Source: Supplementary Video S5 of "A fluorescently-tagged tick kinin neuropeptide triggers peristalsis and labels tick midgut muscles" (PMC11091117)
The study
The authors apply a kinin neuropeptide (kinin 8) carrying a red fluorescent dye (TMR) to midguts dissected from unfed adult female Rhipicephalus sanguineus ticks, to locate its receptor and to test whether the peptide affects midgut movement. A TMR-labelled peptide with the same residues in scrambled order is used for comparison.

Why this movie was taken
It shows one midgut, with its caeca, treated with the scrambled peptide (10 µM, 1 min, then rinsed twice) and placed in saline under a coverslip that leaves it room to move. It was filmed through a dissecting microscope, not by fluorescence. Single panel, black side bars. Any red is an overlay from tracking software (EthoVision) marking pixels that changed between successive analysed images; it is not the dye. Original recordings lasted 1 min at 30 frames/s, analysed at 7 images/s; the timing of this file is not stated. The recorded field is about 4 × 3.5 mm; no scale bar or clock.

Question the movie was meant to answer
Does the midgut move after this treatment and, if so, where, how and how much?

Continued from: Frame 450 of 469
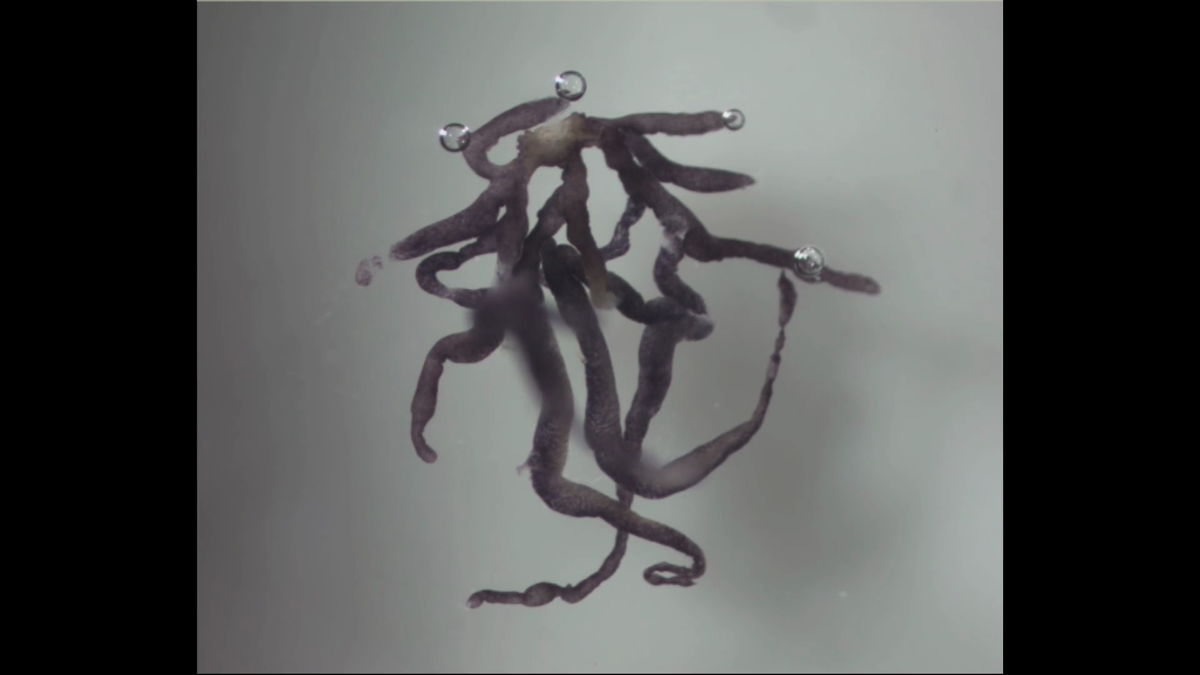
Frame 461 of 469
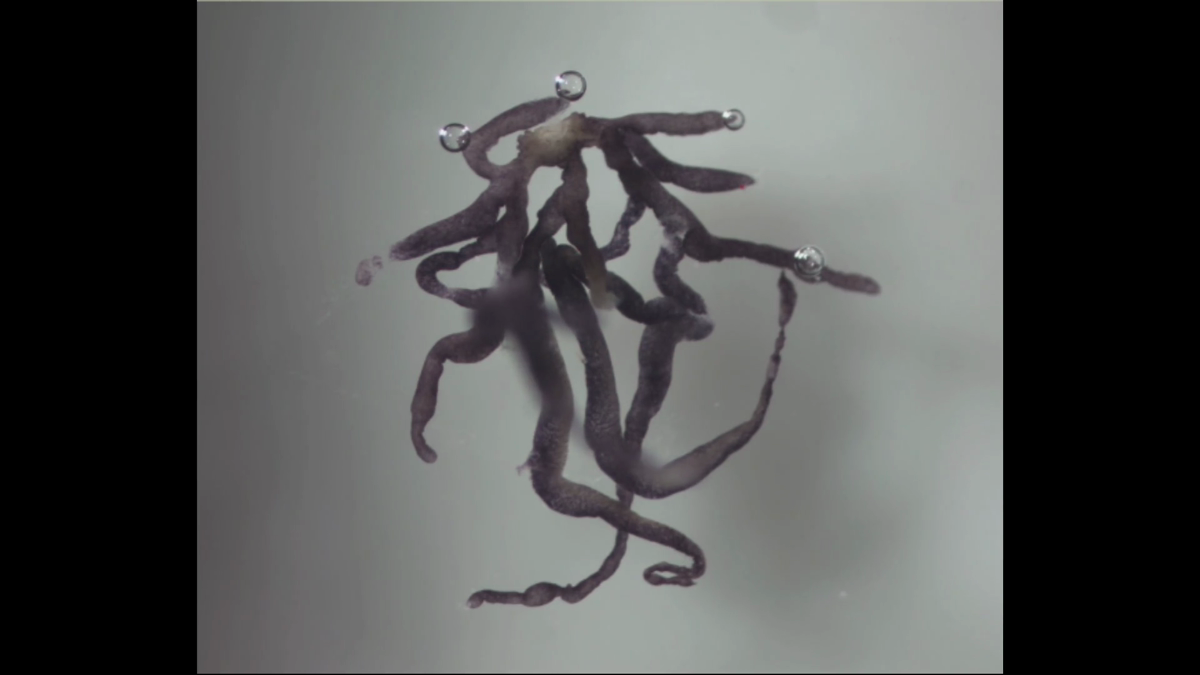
The midgut is at rest, and the movie is still repeating its opening. The ventriculus, the gaps between caeca and the beaded tube keep the form they had then. The speck on one flank just behind the pointed tip of the short caecum is the one already described near the start, seen a second time, so its return is not a new episode.

Seeing it again does not change the reading. Longitudinal fibres pulling for a second or so should bend or shorten the tip, yet its outline holds, and flicker or sway of the tiny tag of tissue at that spot explains the mark more simply. The gut's ability to contract remains untested.

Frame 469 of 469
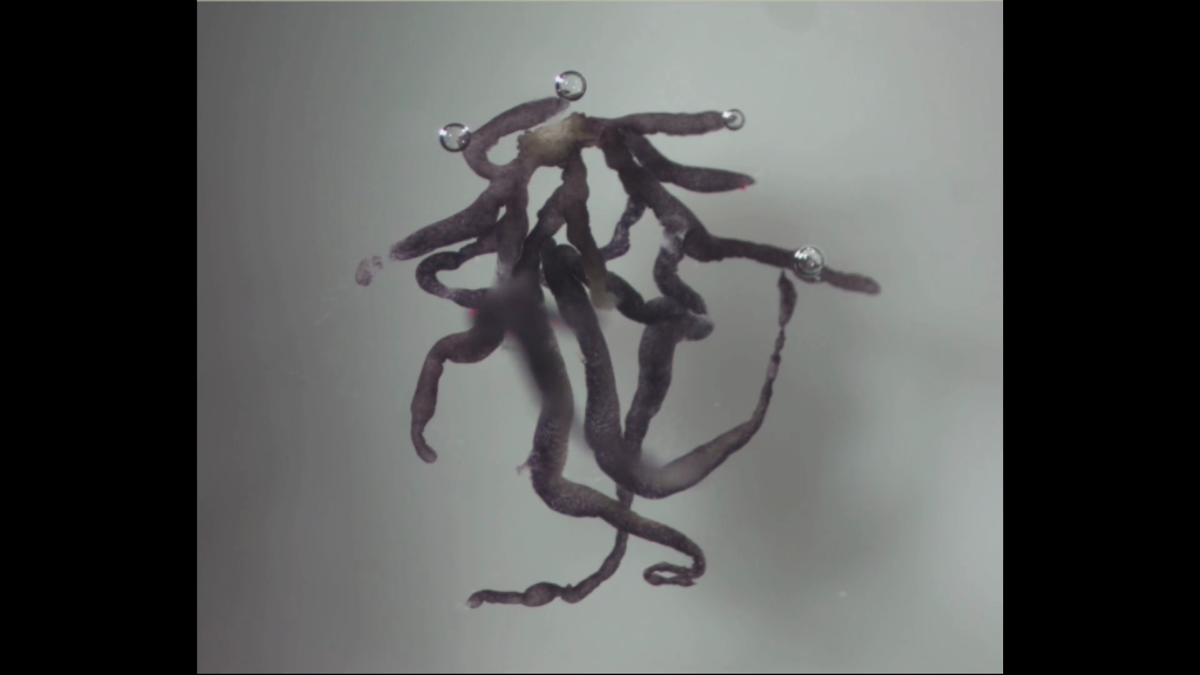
The midgut ends the file in a repeated moment from its opening, not in a new event. The small marks beside the bent caecum and on the soft strand next to the raised long caecum, with the speck at the short caecum's tip, are those of the faint early disturbance, a few seconds into the recording. They therefore came before the abrupt step of the raised caecum and do not show that it recurred at the end.

The repeat does underline where this gut is least steady: the raised, loosely held segments near the hub. A small twitch of the muscle mesh there is possible, but settling, a change of height or a nudge from outside would look the same, and no bend, shortening or constriction is visible. Overall, this gut shows sparse, local, ambiguous movement and no coordinated motility after the scrambled peptide, as expected without kinin-receptor activation, although its ability to contract was not tested.

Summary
The tick midgut is a central ventriculus with blind-ended caeca. In ticks, epithelial cells digest blood largely intracellularly, while an outer mesh of circular and longitudinal muscle squeezes and bends the tubes. Kinins act through a G protein-coupled receptor that raises calcium, found on the outer surface of the midgut in a related tick (PMC6692460). The scrambled peptide should not activate it, so this gut reports mainly baseline activity.

The gut was almost motionless. The recording ends at about frame 446 and then replays its opening, so the last 23 frames are not new (times assume 446 frames span one minute). Widths, bends and beaded segments persisted. At about 11 s the flank of one raised long caecum stepped outward by about 5 µm and returned within a second; neighbouring raised segments moved with it. A soft strand beside it gave smaller, brief shifts (near 3, 38, 45 and 47 s) and crept about 15 µm over the minute; the ventriculus crept about 2 µm. Edge marks on many caeca at about 38 and 50 s came with marked bubble rims and left no change of shape, so they were probably small jolts. The bubbles grew about 4% in radius and may have pushed the gut.

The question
Mostly yes, for this gut. After the scrambled peptide it showed no visible sustained, rhythmic or travelling contraction. Movement was confined to the raised long caecum, its bent neighbour and the strand beside them (frames 22, 83–89, 281, 335, 349), apart from jolts and slow creep. The speck at one short caecum's tip (bouts from frame 6 and from frame 247) came without tip movement. The amount was very low: the tracker marked more than about 100 pixels in only a tenth of frames. In the companion Video S4, probably the kinin 8 treatment, the same count passes that level in every frame and averages about 130 times more, with marks over many caeca throughout. That contrast fits a sequence-dependent effect, but it is one gut each, and contractility was not tested in this one.

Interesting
First, the raised caecum stepped fast and returned more slowly, as a single twitch would. But separate raised segments wander together while focused tubes do not, which favours shared support or height. Confidence in muscle is low. Calcium imaging with focus tracking, before and after calcium-free saline, would separate them; high-potassium saline would test contractility.

Second, the quiet is specific to this organ and state. In the same species the dissected pharynx-oesophagus contracts about 50 times a minute even under a scrambled pyrokinin peptide (PMC8887807). The unfed midgut may lack a resting pacemaker, or dissection may have silenced it; this is a guess. Applying kinin 8 to this same gut afterwards would decide.

Third, the beaded caecum kept its narrow segments all minute. Circular muscle may hold steady tone there, or the lumen may be unevenly filled or collapsed. That the constrictions stand still is fairly certain; their cause is not. Calcium-free saline should widen them if tone holds them, and phalloidin would show whether muscle is denser there.

